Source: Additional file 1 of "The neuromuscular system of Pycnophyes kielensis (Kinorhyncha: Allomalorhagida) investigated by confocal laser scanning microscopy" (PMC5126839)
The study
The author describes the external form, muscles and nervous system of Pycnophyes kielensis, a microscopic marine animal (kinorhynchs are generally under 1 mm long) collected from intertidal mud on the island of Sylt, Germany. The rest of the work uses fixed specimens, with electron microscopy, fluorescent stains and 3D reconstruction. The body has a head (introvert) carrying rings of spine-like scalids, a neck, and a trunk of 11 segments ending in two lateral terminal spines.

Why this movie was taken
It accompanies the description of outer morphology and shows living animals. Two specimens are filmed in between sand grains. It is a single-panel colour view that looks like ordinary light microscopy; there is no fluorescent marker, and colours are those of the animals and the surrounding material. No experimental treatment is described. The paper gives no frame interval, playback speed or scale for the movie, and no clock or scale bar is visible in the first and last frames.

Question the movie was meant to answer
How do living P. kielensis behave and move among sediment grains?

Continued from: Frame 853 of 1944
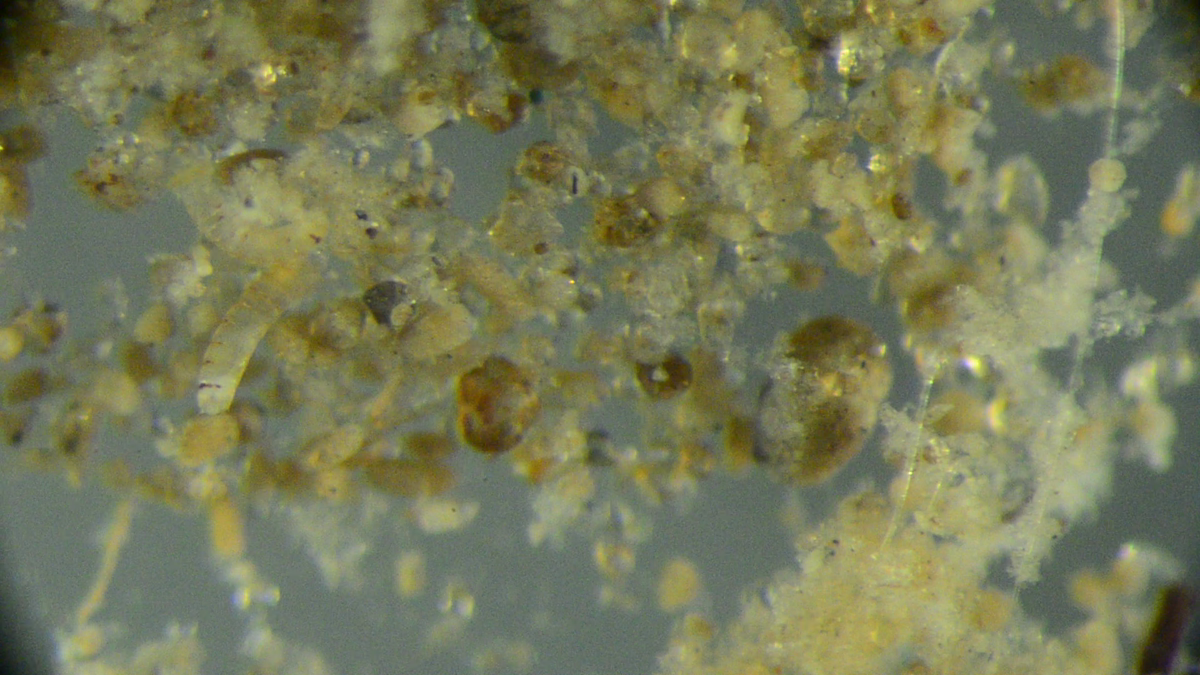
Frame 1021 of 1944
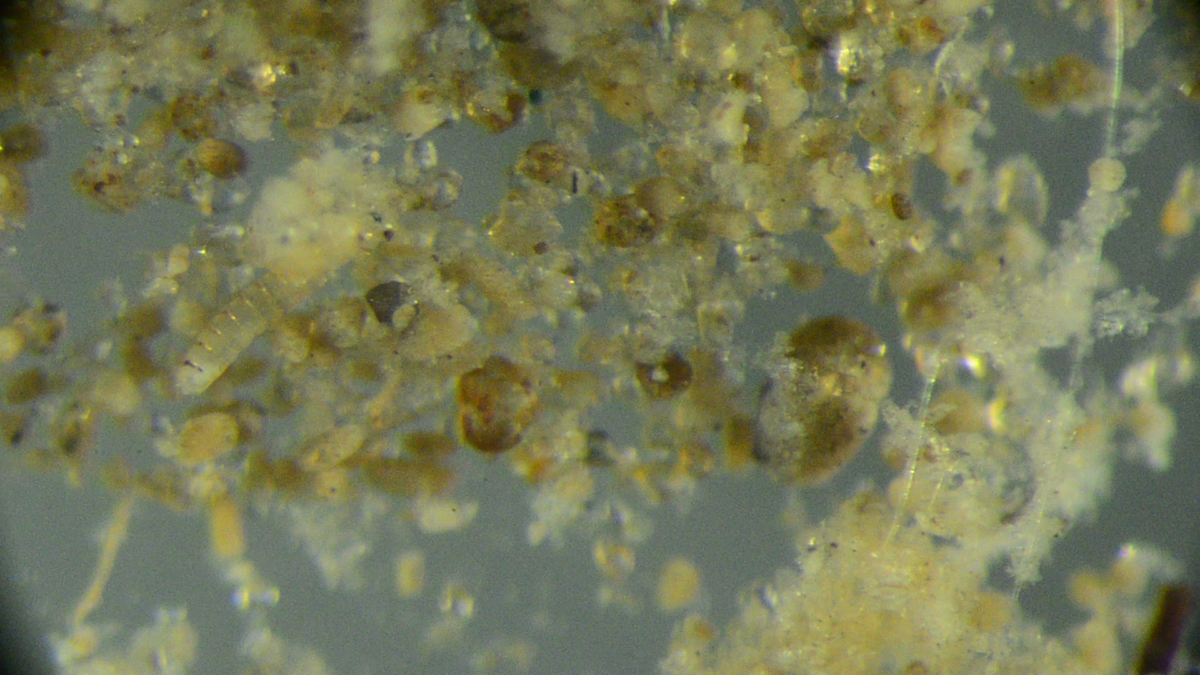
The second kinorhynch sweeps its front through a wide arc, opens its head at the far end of the swing, then curls back against the floc and slips out of sight as the clump closes over it. The front first flips down and away from the floc as a blunt tip, which broadens into a pale, flared end and holds there before narrowing again. That change fits an introvert everted and withdrawn, though scalids are blurred. It then swings up quickly with a tapered, pale tip in open water and wraps tightly along the floc's edge. Longitudinal muscles on opposite sides of the trunk probably shortened in turn, while its dark-marked rear stayed nearly fixed.

As the trunk tightens, the floc becomes rounder and shifts toward the small dark grain. The elongated grain rolls from edge-on to face-on and ends up apart from it. The bending body probably drags sticky detritus with it, although scalid pulling would look similar.

The first animal's rear swings outward more slowly and straightens, while bright bars appear along one margin, fitting segment borders exposed by a roll. The floc still hides its front.

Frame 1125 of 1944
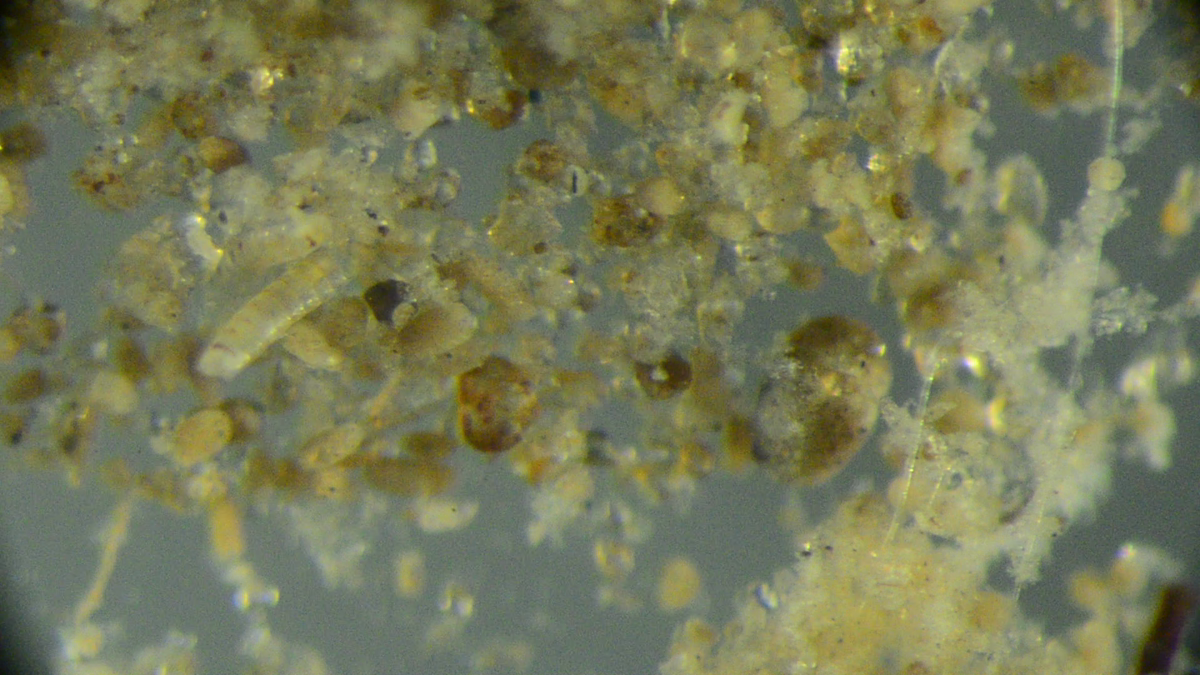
The first kinorhynch stays almost in place while the floc comes off its trunk, then rolls and bends at the end. For most of the interval its rear barely moves. As the floc spreads and thins, more banded segments show beyond its former edge, so this is mainly uncovering rather than forward travel. By the end the dark marks have largely left the visible face, a smoother surface replaces them, a beaded margin faces the small dark grain and the rear has drawn slightly inward. Uneven longitudinal contraction could produce both bend and roll.

The exposed trunk now runs straight toward the small dark grain, while the second animal emerges separately from the floc as a pale arch with a dark mark near its rounded rear. Late on, bright shards and a broad grain turn into view beside the floc, probably shifted by the second animal's hidden front. A translucent, squarish patch stays at the first animal's far end from about midway until the final roll; it could be a neck or partly everted introvert, but without visible scalids detritus is as likely.

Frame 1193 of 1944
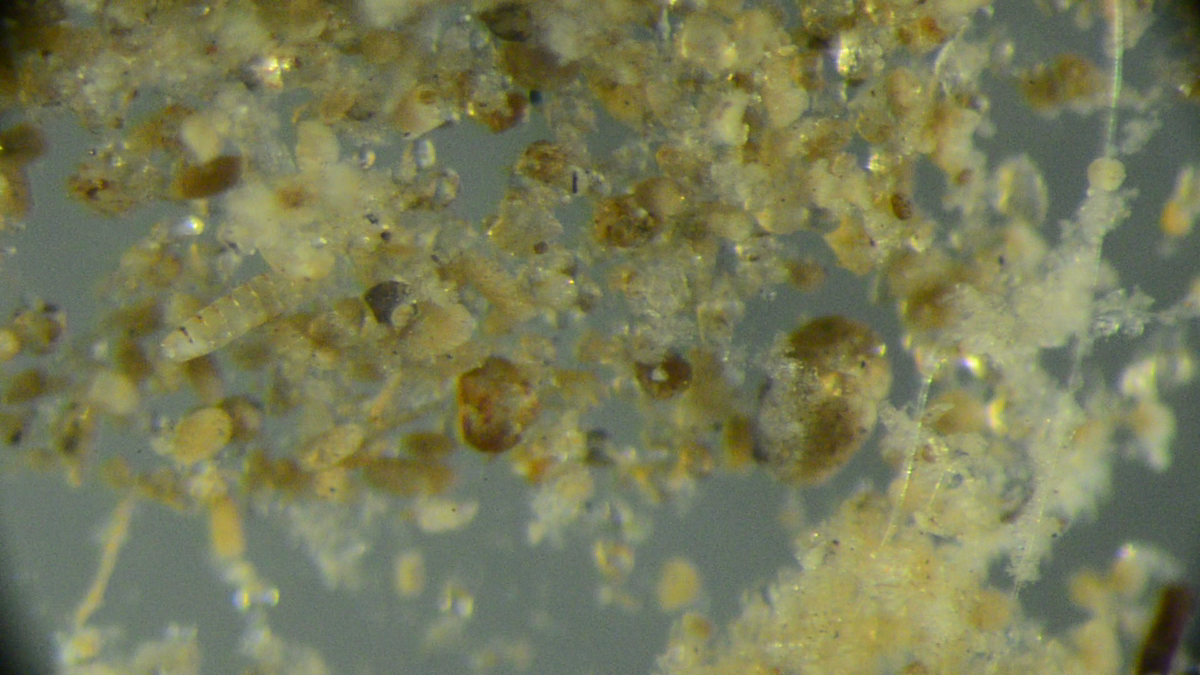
The second kinorhynch comes clear of the floc at its rear and then swings back into it. Early on, its short exposed trunk, banded and with a dark mark near the rounded end, lies beside the first animal with a narrow gap between them. The free end confirms that the two trunks are not joined.

The second animal then quickly swings or tilts, leaving its rounded, dark-marked end against the first trunk while the rest is lost in the floc. The floc blurs as though lifted out of focus, and late on the nearby brown grain turns and shifts, probably levered by the hidden body. A pale lobe on the floc's far side shows no scalids and may be detritus.

The first animal rolls again: the beads move from its margin onto the visible face, and dark marks and cross-bands return. Its rear swings outward, probably through uneven longitudinal contraction, with little clear forward travel.

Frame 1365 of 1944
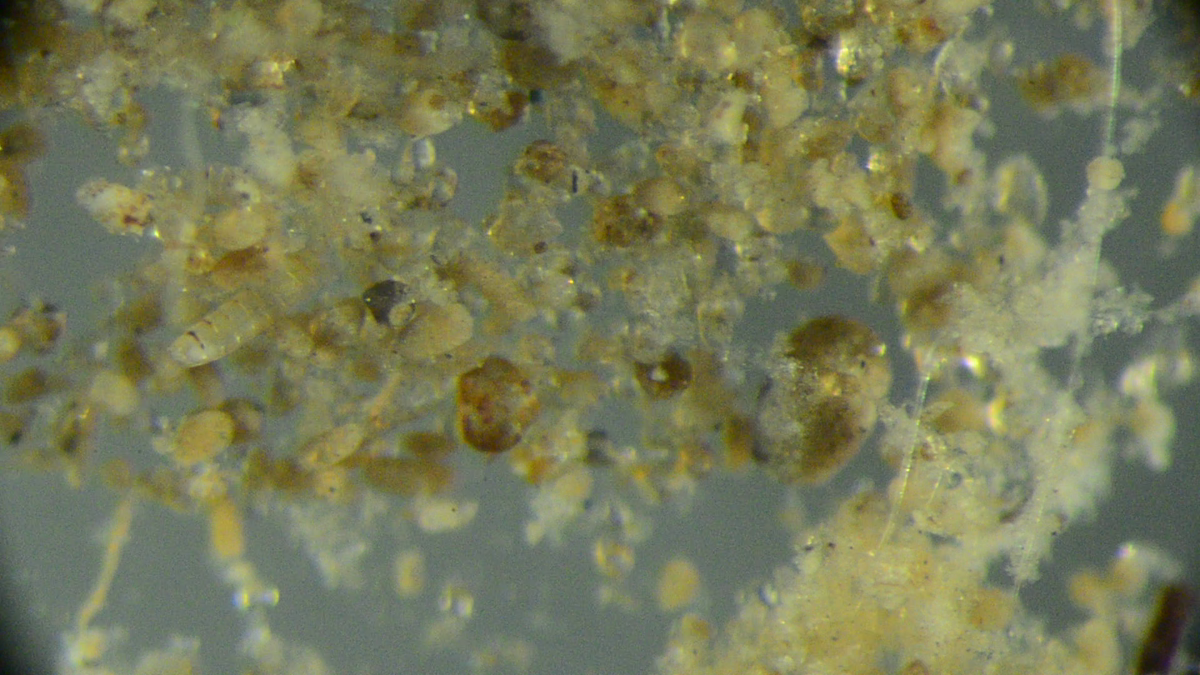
The first kinorhynch holds its rear almost still while the second arches its trunk out of the floc's outer side. A brown grain slides in and turns obliquely, a pale rounded grain following, and both lodge in the angle between the two trunks. The second animal first shows as a pale, straight-edged column with its rounded rear near the first trunk. As it sharpens, regular bright bars and dark marks cross its upper part, which bends away from the floc. These are segment borders, and the bend is probably longitudinal muscles shortening on one side. The trunk could have levered the grains, though sticky detritus dragging them would look similar.

A slender, smooth strand, out of focus at another depth, repeatedly crosses the floc and curves. It is far thinner than a kinorhynch and shows no segments, so it may be another worm or a loose filament.

Late on, the clump shifts quickly and a red-flecked, unsegmented body swings outward, probably detritus. The first animal's visible trunk becomes shorter and steeper, its cross-bands and dark marks still plain. Tilting or covering by grains explains this at least as well as telescoping of its segments.

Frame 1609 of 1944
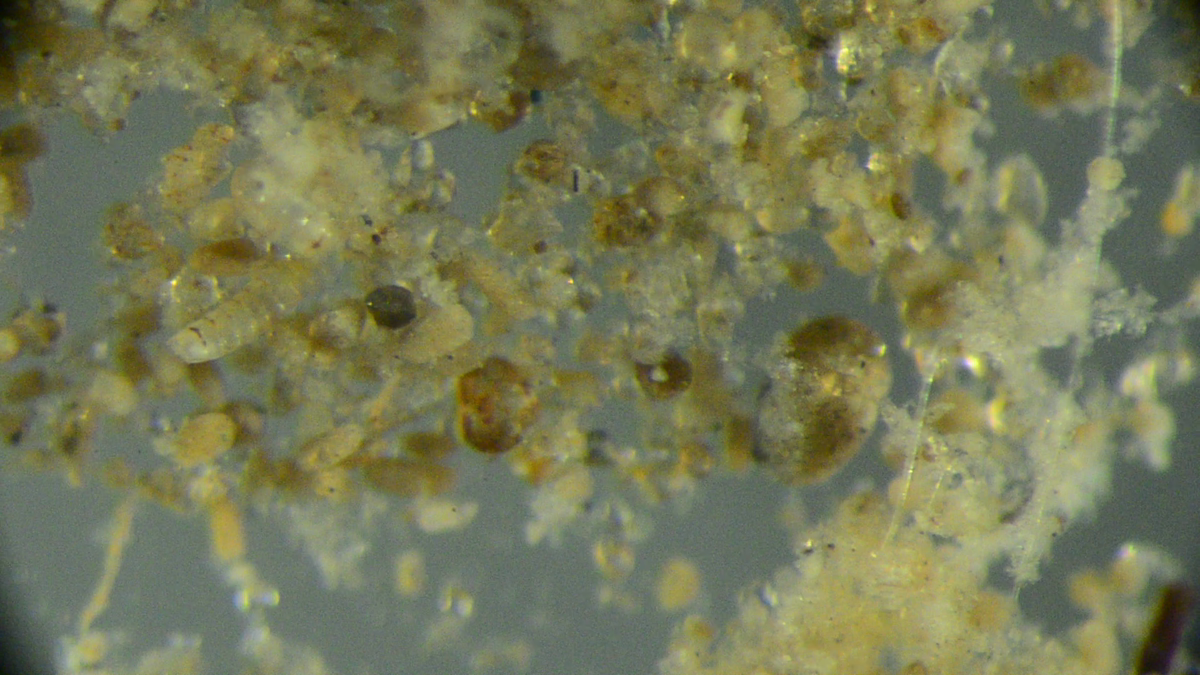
The second kinorhynch is plainly at work inside the floc, bending and straightening while the first stays almost anchored. Early on its trunk arches over the floc's outer side with clear cross-bands, then quickly straightens into an oblique course. It is partly lost among detritus, and by the end a curved, spotted length lies deeper in the floc, with the dark rear mark near the first trunk. Longitudinal muscles shortening on one side and then the other could drive this, with the joints sharing the bend. The red-flecked body swings upright and the brown and pale grains turn repeatedly, so the trunk probably levers them.

The slender strand now throws itself into semicircles and S-bends across the open gap beyond the floc, then slips away among grains. It changes shape from moment to moment while nearby grains stay still, so it is probably a living worm, perhaps a nematode, and not debris pulled by a kinorhynch.

The first animal's rear hardly moves, apart from a brief, small swing as its trunk steepens. Late on, the small dark grain turns quickly, perhaps nudged by a hidden front. No everted introvert or scalid grip is visible.

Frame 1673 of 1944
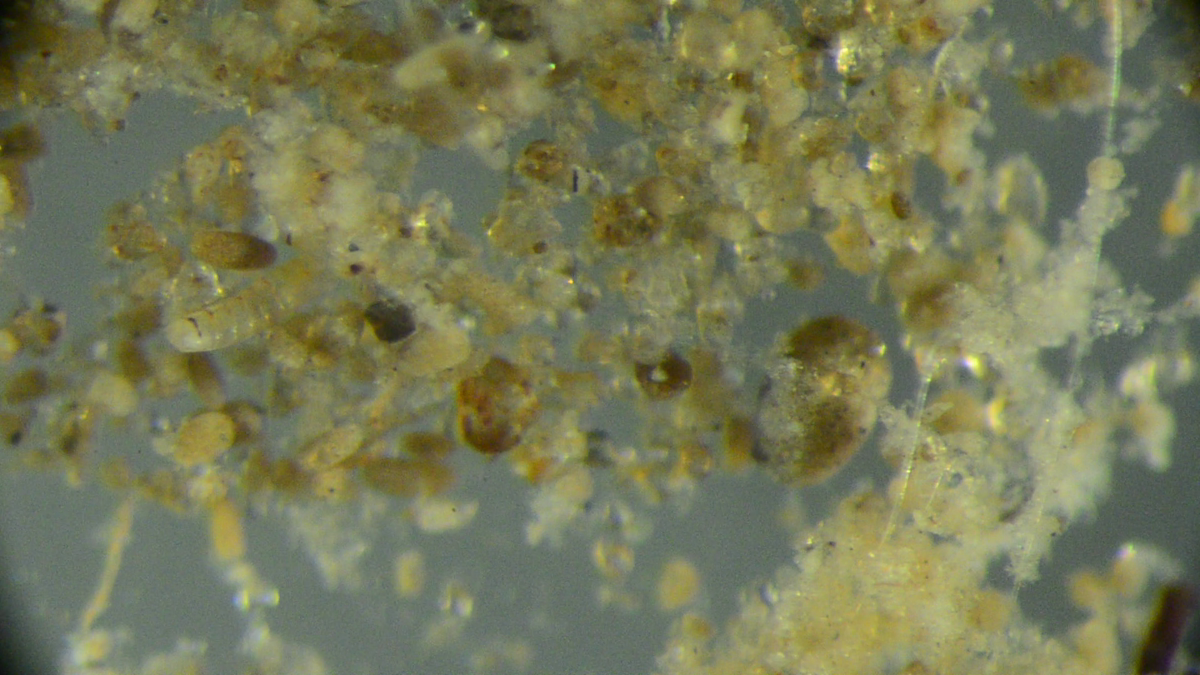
The second kinorhynch stays curled inside the floc, flexing, then abruptly loses its curl and its surroundings break up. A smooth, pale curve fades and returns along the floc's outer edge, while the floc rocks over the brown grain, alternately covering and exposing it. Dark spots dot the curve and a dark mark sits at its end beside the first animal, matching this animal's rear, so it is very probably the trunk, with longitudinal muscles on opposite sides alternating.

Only near the end does the clump rearrange quickly: the curve disappears, the floc loosens, and the brown grain is left fully exposed. The dark mark remains beside that grain while a translucent form appears on the floc's far side, which fits a trunk straightening across the floc from a fixed rear. The small dark grain turns, and clumps in the neighbouring mat shift too; the worm-like strand was last seen there and could be moving those. Grains farther away stay put.

The first animal's rear hardly moves. Bright points appear along its lower margin and its dark marks weaken slightly, fitting a small roll. Its buried front could also have turned the small dark grain.

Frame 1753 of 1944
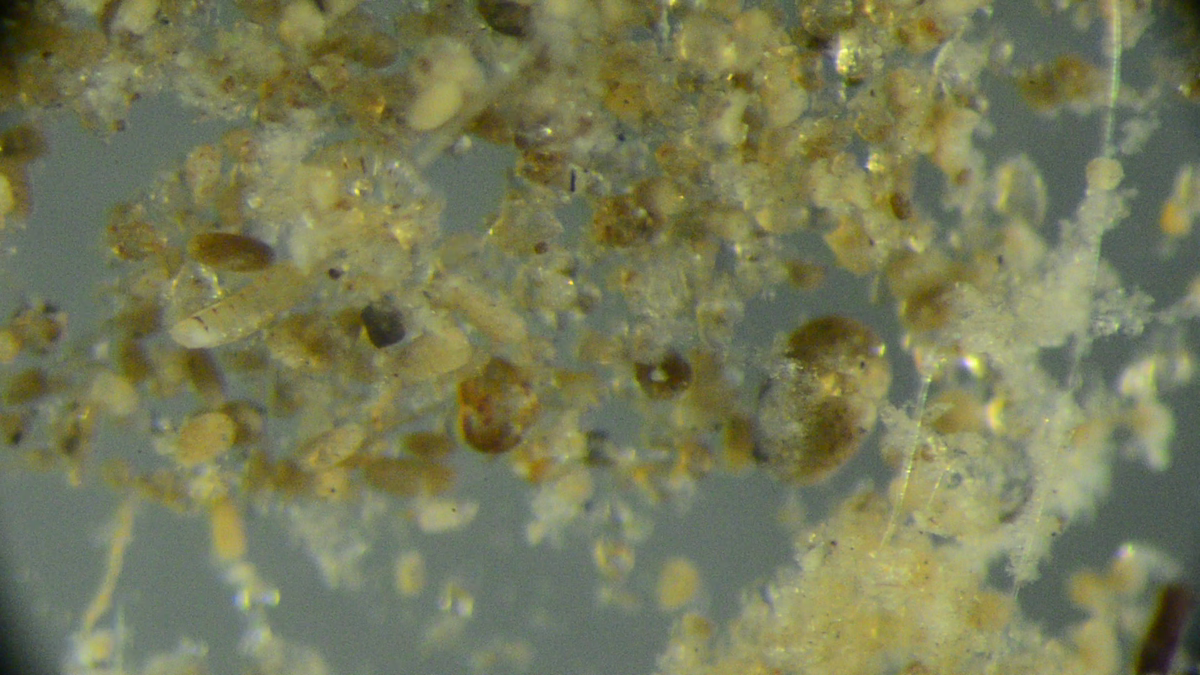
The second kinorhynch has moved its trunk across the floc and curls along the side facing the open gap, while the first rolls late with little travel of its rear. A translucent arch carrying dark bars appears there, and about midway it straightens briefly so that a blunt, dark-spotted end projects into the water, then bends again. By the end bright and dark bars are spaced around its curve. These are segment borders, so the trunk is bending over many joints, its longitudinal muscles probably shortening on the concave side while the floc rounds up around it. The blunt end is probably its front with the head withdrawn.

The first animal keeps a broad, banded face for most of the interval, then narrows, shows a bright lower margin, and ends with a smoother, longer exposed trunk and dark marks nearer its upper edge. That fits a roll with some uncovering.

Beyond the floc, the slender, unsegmented strand returns, and a pale oval body at its end turns with it. The worm that bent freely here before is a likelier mover of this debris than a hidden kinorhynch.

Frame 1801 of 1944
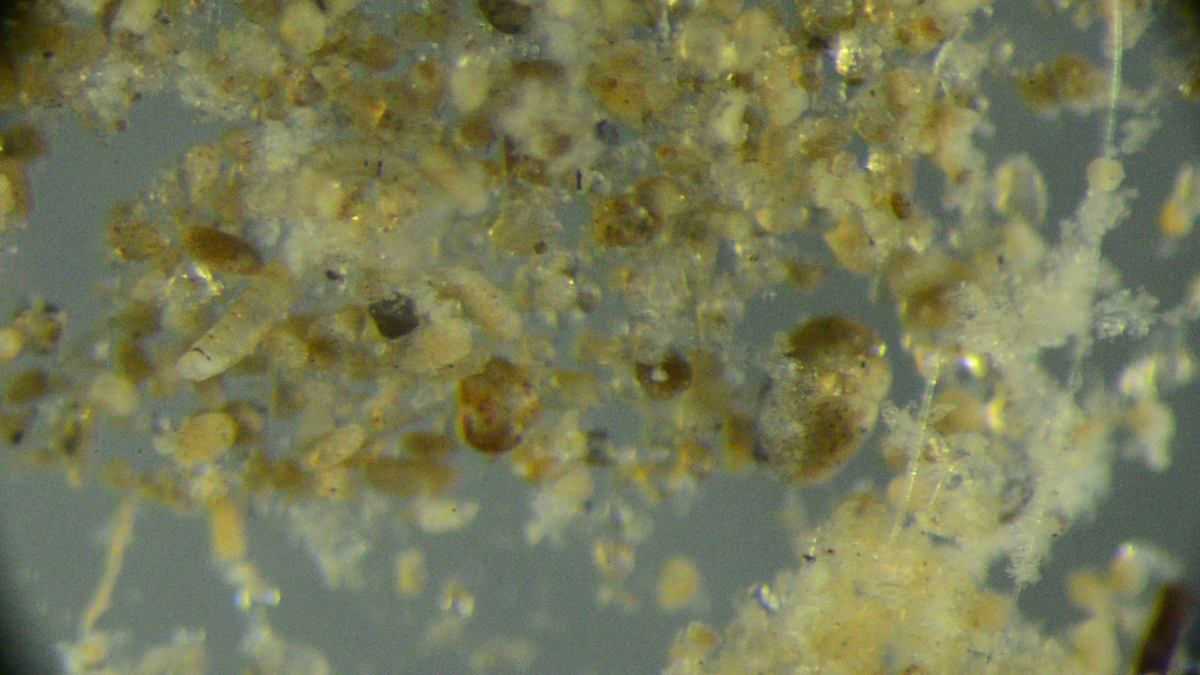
The second kinorhynch holds its curl along the floc's gap side and probably eases it late, while debris beyond it moves into the gap. Dark bars stay near the top of the arched trunk throughout, supporting the reading that these are segment borders. The arch barely travels at first, then looks flatter and fainter by the end, which fits partial relaxation of the longitudinal muscles on its concave side, though loss of focus would look similar.

The slender strand swings upright, slides toward the first animal, briefly crosses over the small dark grain and is then lost. It is nearly straight on this pass, but a strand like it bent into hooks and S-curves earlier, so a worm crossing at another depth is more likely than a stiff filament being dragged. Soon after, pale bodies move quickly into the gap and close it; the worm may have pushed them, but no contact is resolved. One elongated body meets the arch, but without clear segments it cannot be called a trunk end.

The first animal's rear swings outward, mostly late, and its trunk steepens with dark marks still showing: a bend, not an advance. No everted introvert is visible.

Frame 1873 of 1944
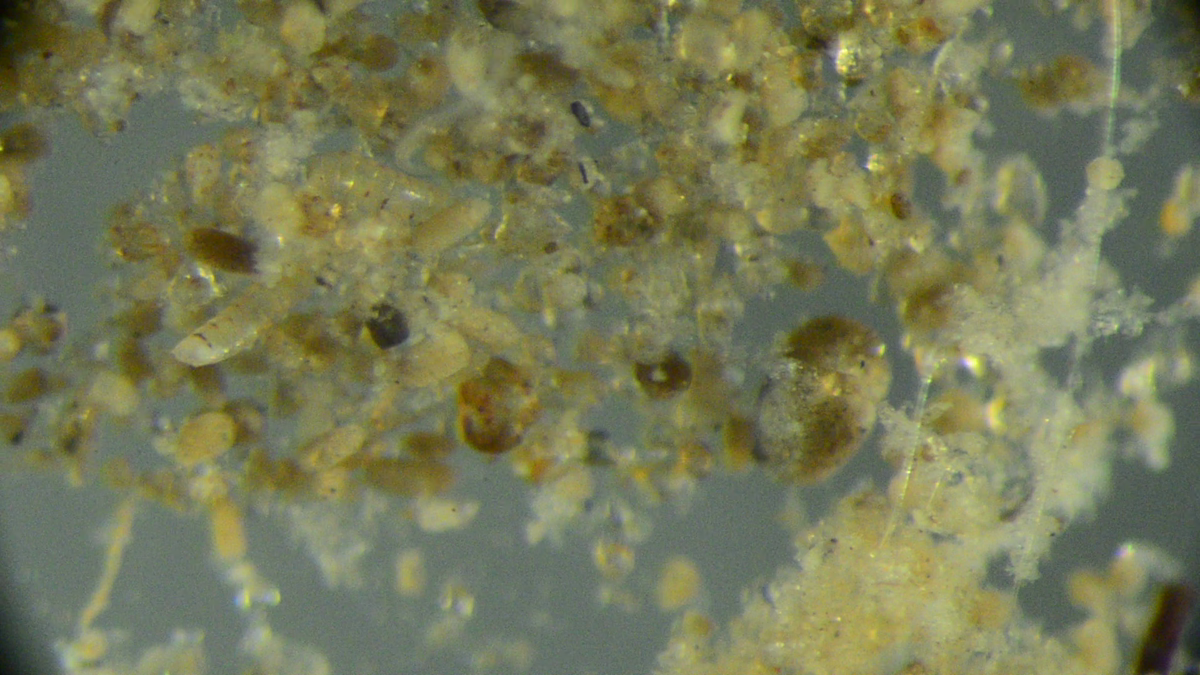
The second kinorhynch shows almost its whole body curled on the floc, then opens part of the curl. Early on the arch can be followed to a smooth, rounded end bent down on the gap side, and a dark mark like its rear mark appears at the opposite end. The rounded end is therefore probably its front, with the head withdrawn. Midway the slender strand sweeps in and lies across the arch, obscuring it. The trunk returns as a broader, translucent curve sloping away from the first animal, with fine bright and dark points along it, which fits unrolling and a roll about the long axis as longitudinal muscles on its two sides change tension.

The elongated body beside it pivots steadily through a wide angle without showing segment joints, so it is more likely a particle turned by the trunk or by the strand than a trunk end. The strand finally bends into a hook beyond the floc, again behaving like a flexible worm.

The first animal's rear stays near its place, then swings outward slightly late on as the small dark grain turns, with dark bars clear on its upper margin. Its hidden front may be nudging that grain. No everted introvert is visible.

